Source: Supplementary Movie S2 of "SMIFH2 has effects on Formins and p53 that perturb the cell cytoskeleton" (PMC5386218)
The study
Formins are proteins that assemble actin filaments, and several also bind microtubules. SMIFH2 is a small molecule widely used to block the formin FH2 domain. The authors test what it does to cultured cells over time and at different doses.

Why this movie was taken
To follow the behaviour of living cells during treatment; individual cells were tracked by hand and cells entering mitosis were counted. Human U2OS cells were plated on gelatin-coated wells and filmed with a 20x phase objective, with no fluorescent marker. Left panel: DMSO (solvent control). Right panel: SMIFH2 (25 µM, the paper's standard dose). The panels show different fields of cells. One image every 5 min; the printed clock (hours:minutes) runs from 00:00 to 16:00. Black arrows mark cells entering mitosis, scored when a flat, spread cell becomes rounded but stays attached. Scale bar 40 µm.

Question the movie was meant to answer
Do cell movement, cell shape and entry into mitosis differ between SMIFH2-treated and control cells over 16 h, and if so, how and when?

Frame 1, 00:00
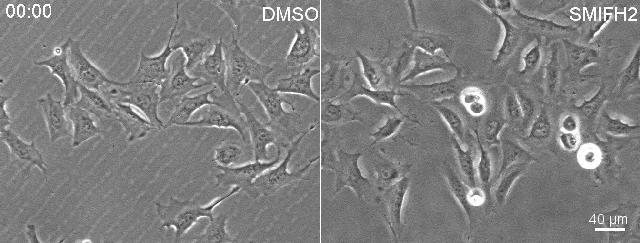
These are U2OS osteosarcoma cells, which crawl on gelatin by pushing out actin-rich protrusions, gripping through integrin adhesions and pulling up the rear with actomyosin. In other work, formins nucleate and elongate unbranched actin filaments for stress fibres, filopodia and the cytokinetic ring, while their microtubule binding helps align the two networks. On entering mitosis, an adherent cell loosens its adhesions, stiffens its actomyosin cortex and rounds up, then divides and respreads. Blocking FH2 activity could therefore affect shape, migration, mitotic rounding or cytokinesis, and any off-target action of SMIFH2 would be superimposed.

At time zero most cells in both fields are in interphase: flat, with visible nuclei, and polygonal or spindle-shaped with tapered processes, so the treated cells still hold adhesion and polarity. Control cells touch in a loose network. The SMIFH2 field also contains several rounded, thick cells, which phase optics ring with bright halos. Two are close pairs, probably daughters just finishing division, and the single sphere beside one pair is either mitotic or poorly attached; a still image cannot decide. These cells probably began rounding before filming, so they suggest a chance difference between fields rather than a drug effect. No cell is yet arrowed as entering mitosis.

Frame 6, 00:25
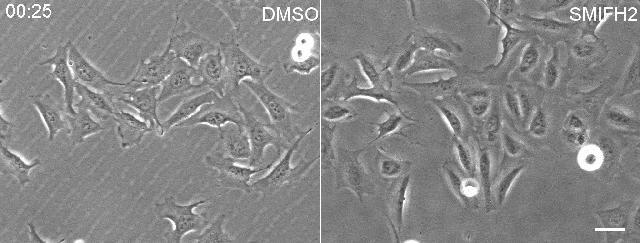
Cells in both fields are finishing mitosis, so SMIFH2 at this early stage does not stop daughters from respreading. The treated pairs lose their bright phase halos as they flatten and re-adhere, which supports reading them as daughters. The pair nearer the middle is much flatter by 00:10. The other spreads more unevenly, its lower daughter lumpy, perhaps from cortical blebbing, which is also common in normal mitotic exit. Both pairs had probably largely completed cytokinesis before filming, so they do not test whether SMIFH2 blocks furrowing.

A control cell at the field edge enters mitosis and divides without an arrow. It is angular and attached, with one thick edge, at 00:00, a sphere in the same place at 00:05, two-lobed at 00:20 and a clear pair by 00:25. Cortical tension and adhesion release thus round it within about five minutes, and an actomyosin ring presumably cleaves it some 15 minutes later. Later counts based on arrows therefore miss this entry.

The treated single sphere stays round, so a prolonged mitosis or poor attachment both remain possible. Interphase cells in both fields remain spread, with only modest edge and shape changes and no clear drug effect.

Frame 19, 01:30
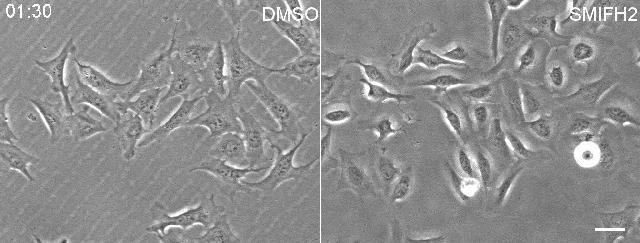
Several SMIFH2-treated cells now lose spread area, while control cells mostly hold theirs. The branched treated cell at the left of its field draws in its processes to a small, angular body by 01:30; a long cell above it pulls in one end after about 01:10, and a spindle cell lower down shortens its tail. Some treated cells toward the right also look thicker around the nucleus, with brighter phase halos. Weakened actin bundles or adhesions could leave contractility unopposed, but ordinary tail retraction also occurs in migrating cells, and a control cell low in its field remodels its edges too, so a drug effect is only tentative.

The control daughters flatten between 00:35 and 00:45 and are well spread by about 01:00, showing rapid re-adhesion after division. The large treated sphere has neither divided nor spread in 90 minutes, making delayed mitosis or poor attachment more likely than normal mitosis. A smaller bright sphere, well away from it beneath the central spindle cells, has been bright since the start and keeps a lumpy interior, possibly a dying or poorly attached cell. No mitotic entry is arrowed.

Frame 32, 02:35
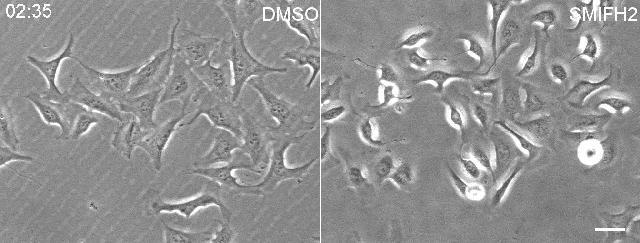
Retraction now spreads through the SMIFH2 field, strengthening the case for a drug effect. Many treated cells pull their cytoplasm in around the nucleus, thickening into crescents or compact bodies with brighter phase halos, while their far tips stay anchored. The small angular cell noted earlier shifts away from its old footprint but leaves thin, beaded threads on the substrate. Above it, two neighbours draw apart: the process between them thins to a thread by about 02:00 and has parted by 02:15, leaving each with a fine tail. The cell bodies are thus shrinking faster than the tips detach, probably because actin support for spreading or adhesion is failing. Residual contractility could drive this, but SMIFH2 also inhibits some myosins in other work, so passive collapse is possible.

Control cells also crawl and form concave edges, but most stay broad, flat and in contact. The large treated sphere still neither divides nor spreads, and no mitotic entry is arrowed.

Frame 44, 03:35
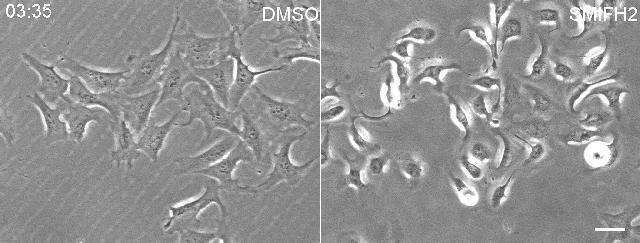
Loss of spread area continues in the SMIFH2 field, and the cells' long connections now give way. The spindle cell near the centre draws its cytoplasm toward one end, leaving a thread by 03:05 that still reaches a small anchored remnant; by 03:35 they have separated. The branched cell further left loses its long process at about 03:15 and compacts, while two touching cells low in the field separate into small bodies. The tails thus thin first and break or release later, consistent with cell bodies pulling on persistent adhesions with too little actin-supported spreading; phase contrast cannot show whether stress fibres are lost.

The response is uneven: a few flat treated cells stay spread in the crowded centre and narrow the gap between them, perhaps protected by contact.

Control cells retract too, notably the scalloped cell low in the field after 03:15, but the star-shaped cell at the upper left broadens against its neighbours. The large treated sphere remains undivided, and no mitotic entry is arrowed.

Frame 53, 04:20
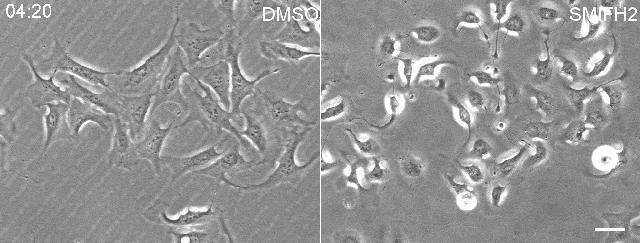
Retraction in the SMIFH2 field proves partly reversible, and shrinking has not slowed the cells. Since 02:00, treated cell bodies have moved further than control ones, with median net shifts over two hours of about 23 µm against 13 µm, although recoil of collapsing bodies must account for some of this. Among the crowded cells toward the right, a narrow, arched cell starts pushing out a flat sheet at about 04:00 and is broad by 04:20, as two cells below it also flatten and lose much of their halo. Arp2/3-nucleated branched actin could support this, though in other fibroblasts SMIFH2 suppresses lamellipodia (PMC10218792), so incomplete inhibition or fading drug activity is equally possible.

Nearby, another cell thins its long upper process to a thread. At the left, the narrow cell draws up into a bright round body by 03:50 but keeps its long, curved tail and is dimmer by 04:20; with no arrow, this looks like collapse onto persistent adhesions rather than mitotic rounding.

Control cells keep remodelling as a network, although the scalloped cell low in the field loses its processes and compacts, so retraction is not unique to treatment. The large treated sphere still does not divide.

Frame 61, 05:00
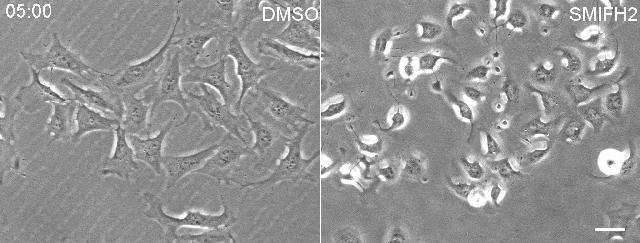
SMIFH2-treated cells stay compact but still move, so loss of spreading has not meant loss of motility. The tailed cell at the left shifts its body roughly 20 µm toward its curved tail, which shortens, while fine threads stretch back to its old position. The body is probably pulled toward the remaining anchorage as opposite adhesions give way; passive recoil or residual contractility could both do this. In the crowded region, the cell with the long upper process loses it by about 04:35 and settles into a compact shape, and near the centre another cell narrows and thickens along one side after 04:40. Several neighbours remain flat, so the response is still uneven.

The control gives a useful contrast: the scalloped cell low in its field pushes processes back out from about 04:35 and is broadly respread by 05:00, and the upper-left cell widens into a sheet. Control retraction here is part of a cycle.

Neither bright treated sphere divides, and no mitotic entry is arrowed.

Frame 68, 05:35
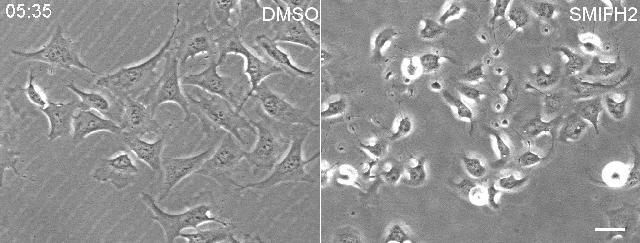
Cells in both fields are pulling apart, but the control cells convert this into directed spreading while most treated cells stay compact. Low in the control network, a long cell releases its junction with its neighbours between about 05:05 and 05:20, draws its body away and holds a broad, ruffled sheet over open substrate. That is front-rear polarity at work: adhesions give way at one end while branched actin probably drives the other. The upper-left control cells also separate, one extending a long process.

In the crowded SMIFH2 region, a flat cell at the group's edge becomes concave, with a pointed tail from about 05:15, and another narrows its upper process to a stiff-looking spike. Contact therefore offers at best partial protection. In the cluster at the lower left, a compact cell thickens into a bright, rounded body between 05:05 and 05:20, with its dark cytoplasm curved inside and a short process still attached. It is not arrowed and started from an already shrunken shape, so collapse is likelier than mitosis. The tailed cell at the left takes up its curved tail and dims, and a neighbour below starts to lose its bright edges, so partial respreading continues. The large sphere is still undivided, and no mitotic entry is arrowed.

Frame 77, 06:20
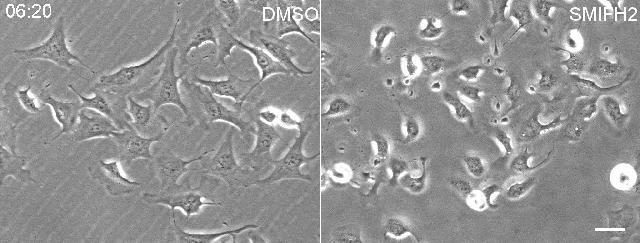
A control cell now runs through a full mitotic rounding and division, marked by the movie's first arrow and confirming the normal timescale. It is still flat at 05:45, a bright attached body by 05:50, two-lobed at 06:10, and a pair of lengthening daughters by 06:20. Adhesion release and cortical stiffening thus take about five minutes, and visible cleavage follows roughly 20 minutes later, much as in the unarrowed control division at the start, presumably after chromosome alignment and anaphase, which are not resolved here. The daughters' early elongation suggests that re-adhesion is starting.

Against this, the large SMIFH2-treated sphere, undivided for over six hours, is not in a normal mitosis; arrest or poor attachment remains possible. Two control entries in six hours, only one of them arrowed, against none under treatment are too few to show that SMIFH2 reduces mitotic entry.

Treated interphase cells mostly stay compact. Near the lower left, one loses its corners and flattens by 05:50, then narrows again with a thick edge by 06:20, so respreading there is short-lived.

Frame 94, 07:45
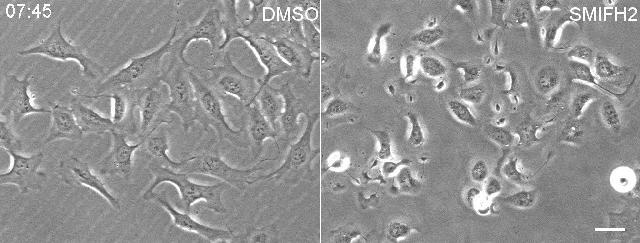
Control daughters complete their return to interphase shape, while treated cells regain area without regaining polarity. The control pair loses most of its bright phase halo by 06:35, lies side by side as flattening cells at 06:50, and has merged into the surrounding network by 07:45. Adhesion and protrusion thus recover within about half an hour of cleavage. The compact control cell at the left also respreads into a multipointed shape.

Under SMIFH2, several thick cells in the upper and crowded regions flatten into smooth ovals or discs with visible nuclei, the broadest by about 07:30. They form few tapered processes, so branched actin may be driving spreading while the bundled actin, or actin–microtubule alignment, that elongates a cell remains weak; that is a guess. Others stay narrow and crescent-shaped.

The smaller bright sphere at the left becomes angular after 07:15, suggesting re-attachment or collapse, not division. The large sphere is unchanged, and no new mitotic entry is arrowed.

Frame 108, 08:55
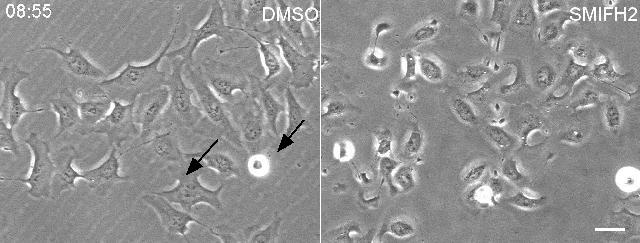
The second arrowed control cell enters mitosis, pulling itself into a sphere through its last anchorage. At the right of its field it is still flat at 08:35, a bright teardrop with one tapered process at 08:40, and a sphere by 08:55, displaced roughly 45 µm toward that process. Adhesions thus let go unevenly, and tension or recoil probably draws the body to the remaining one. The arrow was there by 08:20, before rounding, so the star-shaped cell newly marked below it is flagged while still flat.

Under SMIFH2, a long cell at the upper left also gathers into a bright body on a thread, but over about an hour and without an arrow, suggesting collapse onto a persistent adhesion, although slow mitotic rounding is not excluded. Several lower-left cells broaden into smooth ovals, continuing the weakly polarised respreading, while one at the crowded right loses its sheet. The smaller bright sphere is round again by 08:10, so its angular phase was not lasting re-attachment. The large sphere is unchanged.

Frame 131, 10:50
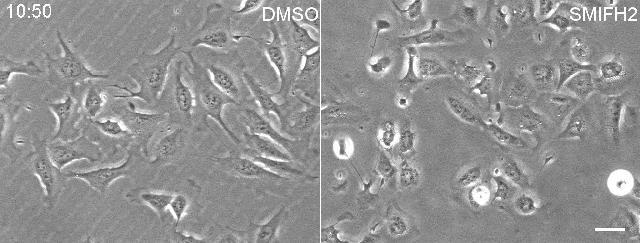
Two control cells complete mitosis, showing that division and re-adhesion run on a consistent timetable without the drug. The sphere at the right is two-lobed by 09:15, its daughters are largely flat by 09:50, and by 10:10 they lie as parallel spindles beside their neighbours. The star-shaped cell releases its processes and rounds by 09:15, drifts against the cell below, cleaves by 09:50, and forms two angular, attached daughters by 10:30. Cortical rounding, furrowing and renewed protrusion thus follow in order, presumably as integrin adhesions are lost and rebuilt.

The tailed, rounded SMIFH2 cell at the upper left stays bright until about 10:30, then dims by 10:50 without dividing, which favours collapse over mitosis. Nearby, an oval cell lengthens into a spindle, and several crowded cells broaden, so some treated cells now regain elongation as well as area. They do not regain travel: between 08:00 and 10:00 treated bodies shift a median of only about 5 µm, against 16 µm in the control, as expected of cells that spread without a stable front and rear. Low in the field another cell compacts. The large sphere is unchanged. Three arrowed control entries against none remain suggestive, not conclusive.

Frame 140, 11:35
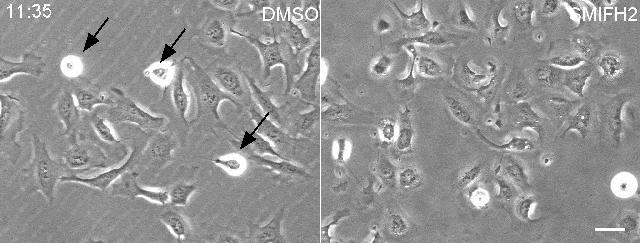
Three more control cells enter mitosis within about 25 minutes, each releasing its processes before its cortex draws the body into a sphere. The star-shaped cell at the upper left shortens its arms from 11:00 and is nearly armless but still flat at 11:10, then is a sphere by 11:20: gradual adhesion loss, then rapid rounding, probably through RhoA-driven myosin tension and osmotic swelling, as in other animal cells (PMC7423972). Its neighbour is still flat at 11:20, a taut triangle on a long thread at 11:30, and nearly round with a small bleb at 11:35, so its last anchors yield within minutes. The third, near the earlier daughters, becomes a bright teardrop between 11:30 and 11:35.

No SMIFH2 cell within the field does this. A bright rounded body does appear at its extreme left edge from 11:20, but it lies mostly outside and unarrowed, so it could be a mitosis or a loose cell. One spindle in the central pair gathers into a small body on a long curved tail by 11:20, remaining flat and unarrowed, so it resembles retraction. The large sphere is unchanged. Six arrowed control entries against none now make reduced mitotic entry more convincing, though this is one field each, and cell-cycle delay and general toxicity are both possible.

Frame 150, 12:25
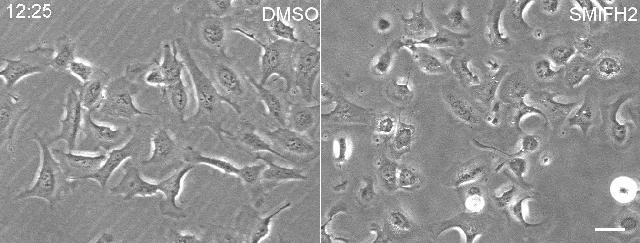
All three control cells complete mitosis almost together, so the control cell cycle and cytokinetic machinery still work well at 12 h. The first sphere is two-lobed by 11:45, the second by 11:50 and the third by 12:00, roughly 15 to 25 minutes after rounding, matching the earlier divisions. The second loses its bleb and becomes a smooth sphere before cleaving, presumably as its cortex tightens evenly. Re-adhesion then varies: the third cell's daughters stretch into thin spindles within about 15 minutes, perhaps along retained adhesions, while the second's stay compact until about 12:10 and are angular by 12:25.

SMIFH2-treated cells within the field still remodel without rounding for division. The bright body at the extreme left edge withdraws from view by about 11:55; its half-hour stay would fit a mitosis, but too little of it shows to tell. Near the upper-left cluster, one cell draws its body away from its neighbours on a thin thread. The long-tailed central cell keeps its tail while its body compacts, further supporting retraction, and a cell at the far right narrows into a crescent. Others remain flat ovals. The large sphere is unchanged. With no treated cell dividing in view, the movie cannot test whether SMIFH2 blocks the furrow itself.

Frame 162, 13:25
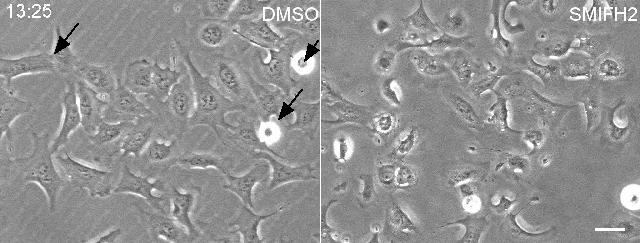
Two more control cells round up for mitosis, and each collapses from a flat sheet to a sphere in about ten minutes, even against close neighbours. The elongated cell at the right is flat at 13:05, a bright body with uneven edges at 13:15 and a smooth sphere with small blebs by 13:25, as expected when the cortex stiffens while the last adhesions and membrane are drawn in. The cell at the field edge goes from flat at 13:15 to spherical by 13:25. A third cell, at the upper left, is arrowed but still flat, so eight control cells have now rounded after arrowing, against none under SMIFH2.

Treated cells only remodel. The long-tailed central cell keeps its thinning tail until about 13:05 and has lost it by 13:25, leaving a small remnant at the old tip, which confirms retraction. In the crowded region one cell spreads into a broad, pointed sheet while a star-shaped neighbour narrows. The large sphere, still undivided, drifts about 10 µm, which favours weak attachment.

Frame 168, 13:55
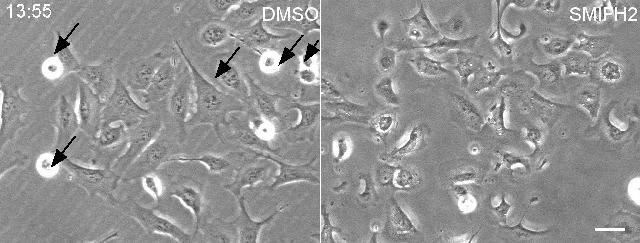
Mitotic entry in the control now comes as a burst, with three more cells releasing their adhesions and rounding within about 20 minutes. The upper-left cell goes from a long flat sheet at 13:30 to a sphere at 13:35, showing how quickly the cortex can take over once the last anchors yield. The star-shaped cell below follows between 13:40 and 13:50, and a third, near the right edge, is angular at 13:50 and spherical at 13:55, still on a fine thread. The clustering may reflect partial cell-cycle synchrony from plating, or chance.

The sphere at the field edge elongates at 13:40, when two dark bars suggest separating chromosomes, and has cleaved into two lobes by 13:50. The sphere below it splits into unequal-looking lobes from 13:30; tilted daughters or a large bleb could explain this.

Eleven arrowed control cells have now rounded, against none under SMIFH2, where cells only remodel: one in the crowded right group spreads while others stay crescent-shaped, and the large sphere remains undivided.

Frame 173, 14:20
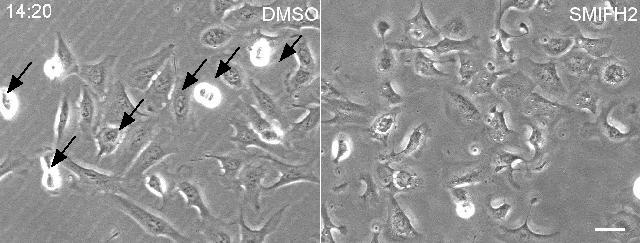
The control burst of mitosis continues, and one cell now shows the whole path from sheet to chromosome separation. Near the centre, it is flat at 13:55, a taut spindle at 14:00 and a sphere on a single thread by 14:05. By 14:20 it is oval with two parallel dark bars, probably anaphase chromosomes, so alignment and separation take only about 15 minutes after rounding. The left-edge cell rounds even faster, between 14:15 and 14:20, making thirteen arrowed control cells; of two more that are marked, one is still flat and the other is drawing in its edges. The lower-left sphere cleaves by 14:10. The right-edge daughters lose most of their halo by 14:05 and are spread by 14:20, and the unequal-looking pair also flattens, as expected for daughters re-forming adhesions. The upper-left sphere has not clearly cleaved after about 45 minutes, although it looks smaller from 14:10.

SMIFH2-treated cells still only remodel: one low in the field stretches into a concave, multipointed shape while its neighbour compacts. Their persistent bright spheres do not visibly divide, and the large one is now half out of the field.

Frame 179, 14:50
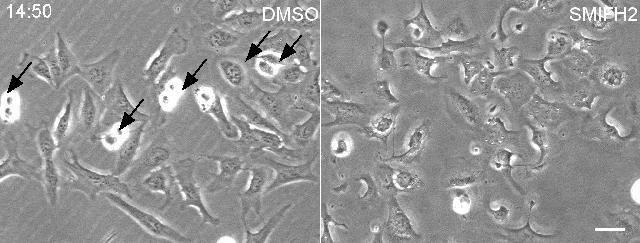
Control cells keep dividing, and one pair now shows that sister cells need not re-adhere together. The central cell, in anaphase at 14:20, is two-lobed by 14:25. From 14:35 its lower daughter flattens and runs out as a long tongue between neighbours by 14:45, while its sister stays round, perhaps because few of the second daughter's adhesions or retraction fibres survived. The same asynchrony may explain the upper-left sphere I called uncleaved: it flattens by 14:35 beside a spindle-shaped cell that could be its earlier-spreading sister.

Both marked cells round, by 14:25 and 14:30, making at least fifteen arrowed. The later one, nearer the centre, cleaves by 14:50, 20 minutes after rounding; the left-edge cell does so by about 14:45. The upper-right pair, cleaved by 14:25, is flattening by 14:50, and a newly arrowed cell beside it is still flat. At the bottom edge, an unarrowed cell goes from flat at 14:40 to a bright sphere at 14:45, probably one more mitosis lying partly outside the field.

SMIFH2-treated cells only remodel, several in the crowded region becoming concave or crescent-shaped. A bright sphere low in that field changes texture and looks lumpy without forming a clear pair, suggesting blebbing.

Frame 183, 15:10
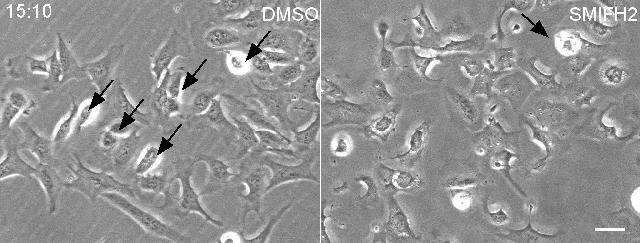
The first SMIFH2-treated cell now rounds up for mitosis, so 25 µM has not made mitotic entry or rounding impossible. Near the upper right of its group, it is still spread at 14:55, draws in to a thicker, rough-edged body at 15:00, and is a bright, blebbed body by 15:05 and a sphere by 15:10. That is close to control speed, so its cortex can still build tension and its adhesions still release. Incomplete inhibition, fading drug activity or formin-independent contractility could explain this. One entry after 15 h, against at least sixteen in the control, points to reduced or delayed entry rather than a complete block; cleavage remains untested.

The marked control cell at the upper right rounds by 15:05, while two newly arrowed cells have only narrowed and thickened by 15:10. The central daughters flatten between 15:00 and 15:10, and the lagging sister spreads by 15:00, so its re-adhesion was merely delayed. Other treated cells only remodel.

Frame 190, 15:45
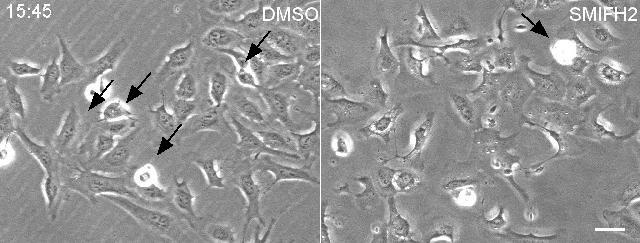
The treated cell that rounded by 15:10 has still not cleaved by 15:45, a first hint that SMIFH2 slows progress through mitosis as well as entry into it. It stays a bright, single sphere, whereas most control cells cleave 15 to 30 minutes after rounding. A slow spindle checkpoint or a formin-poor contractile ring could cause this, but with one cell followed for 35 minutes, ordinary variation remains possible.

Control cells keep to their timetable. The upper-right sphere is two-lobed at 15:35, about 30 minutes after rounding, and its daughters are already angular and attached by 15:40. The two cells that had only narrowed complete rounding by 15:20, making at least eighteen arrowed. The left one shifts about 35 µm in a single five-minute step after 15:25, probably toward a remaining anchor, and looks two-lobed by 15:45; the lower one is still single. A triangular neighbour, flat at 15:40, is thick and compact at 15:45, with threads to its old tips. An unarrowed cell at the left edge, spread at 15:35, pulls in at 15:40 and is a sphere by 15:45, probably another entry.

Other treated cells only remodel; the upper-left stalked cell spreads its body along its stalk into a spindle.

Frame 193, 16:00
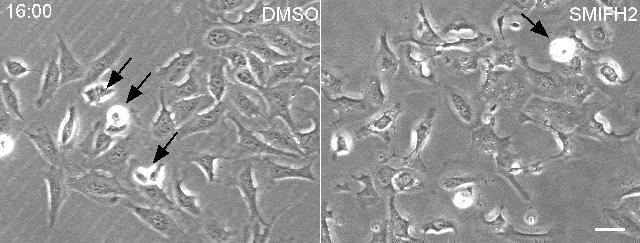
Control cells are still dividing and re-adhering on schedule at 16 h, while the one treated mitotic cell remains uncleaved. The lower control sphere cleaves by 15:50, about 30 minutes after rounding, and its two dark-centred daughters are angular by 16:00. The left pair goes from bright lobes to an angular, lower shape by 15:55 but keeps bright edges at 16:00, so its re-adhesion has begun and is not complete. Its triangular neighbour rounds by 15:50, making at least nineteen arrowed control entries, and the unarrowed left-edge cell is still a sphere.

The treated cell is still a single sphere about 50 minutes after rounding, longer than most control cells take, with only its surface and interior texture changing. That strengthens the hint of slowed mitosis, but one cell cannot separate checkpoint delay from a failing furrow.

Other treated cells barely change. Over 16 h, SMIFH2 cells retracted, partly respread with less polarity, and rarely entered mitosis; formin inhibition, off-target myosin effects or general toxicity could each contribute.

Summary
U2OS cells spread by coupling actin-driven protrusion to adhesion, and divide by releasing those adhesions, rounding, cleaving and respreading. Control cells did this throughout. They stayed broad and polarised, retracted and re-extended in cycles, and made at least 19 arrowed mitotic entries, the first at about 05:50 and most after 11:00. An unarrowed control cell rounded at 00:05 and divided, and two edge cells rounded unarrowed after 14:40. Rounding typically took 5–15 minutes, cleavage usually followed 15–30 minutes later, and daughters then re-adhered.

SMIFH2-treated cells began spread, and two probable daughter pairs flattened by 00:25. From about 01:10 their bodies drew in while tips stayed anchored, leaving threads that parted between 02:15 and 05:00. The area of thick, bright-rimmed cell edge roughly doubled to a plateau between 03:35 and 05:35, then fell back by about 10:50. Some cells respread from 04:00, and by 07:45 several were smooth ovals with few processes. Pointed and elongated shapes reappeared from about 10:50, alongside compact cells. One treated cell rounded for mitosis at about 15:05 and remained uncleaved at 16:00. Weakened actin bundles could explain the collapse, and branched actin the respreading, but neither was visible here.

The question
The movie answers it largely, for one field each. Shape differs clearly: treated cells retract from 01:30, are compact at 04:20, and are rounder and less polarised than control at 08:55, with incomplete recovery by 16:00. Mitotic entry is strikingly lower, at least 19 arrowed against one; a bright body mostly outside the treated field at 11:20–11:50 could be one more. The gap opens from about 08:40 and is plainest at 13:55–16:00, so reduced entry and cell-cycle delay both fit. Movement differs in two phases. Bodies marked by eye shifted a median of 23 µm under SMIFH2 against 13 µm in the control from 02:00 to 04:00, similarly from 04:00 to 06:00 (15 against 20 µm), and only 5 against 16 µm from 08:00 to 10:00. The rise is thus transient, and part of it may be recoil of collapsing bodies. About 20 cells per field and one dose cannot establish frequency, dose dependence or formin specificity.

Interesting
1. Treated cells collapse and move more, then partly respread and move less. This could mean drug loss, actin compensation or a slower second effect of the drug. The pattern is fairly certain, the cause unknown. Replenishing SMIFH2, measuring its activity over time and imaging actin with an Arp2/3 inhibitor would separate them.

2. Tips stay anchored while bodies retract, so adhesion turnover may fail before contractility does. The persistence is clear, but control tails sometimes do this too, and SMIFH2 inhibits several myosins in other work (PMC8121067). Imaging labelled paxillin with traction-force measurement, with and without myosin inhibition, would show whether bodies pull actively or recoil; formin knockdown would test specificity.

3. The single treated mitotic cell rounds at near-normal speed but stays uncleaved for about 50 minutes, longer than most control cells. Rounding may thus be less drug-sensitive than later mitosis; SMIFH2 makes NIH3T3 cells multinucleate in other work (PMC10218792), which would fit a failing furrow. Confidence is low, with one cell and no endpoint. Labelled chromosomes and actin, filmed longer with drug added just before or after rounding, would distinguish checkpoint delay from furrow failure.

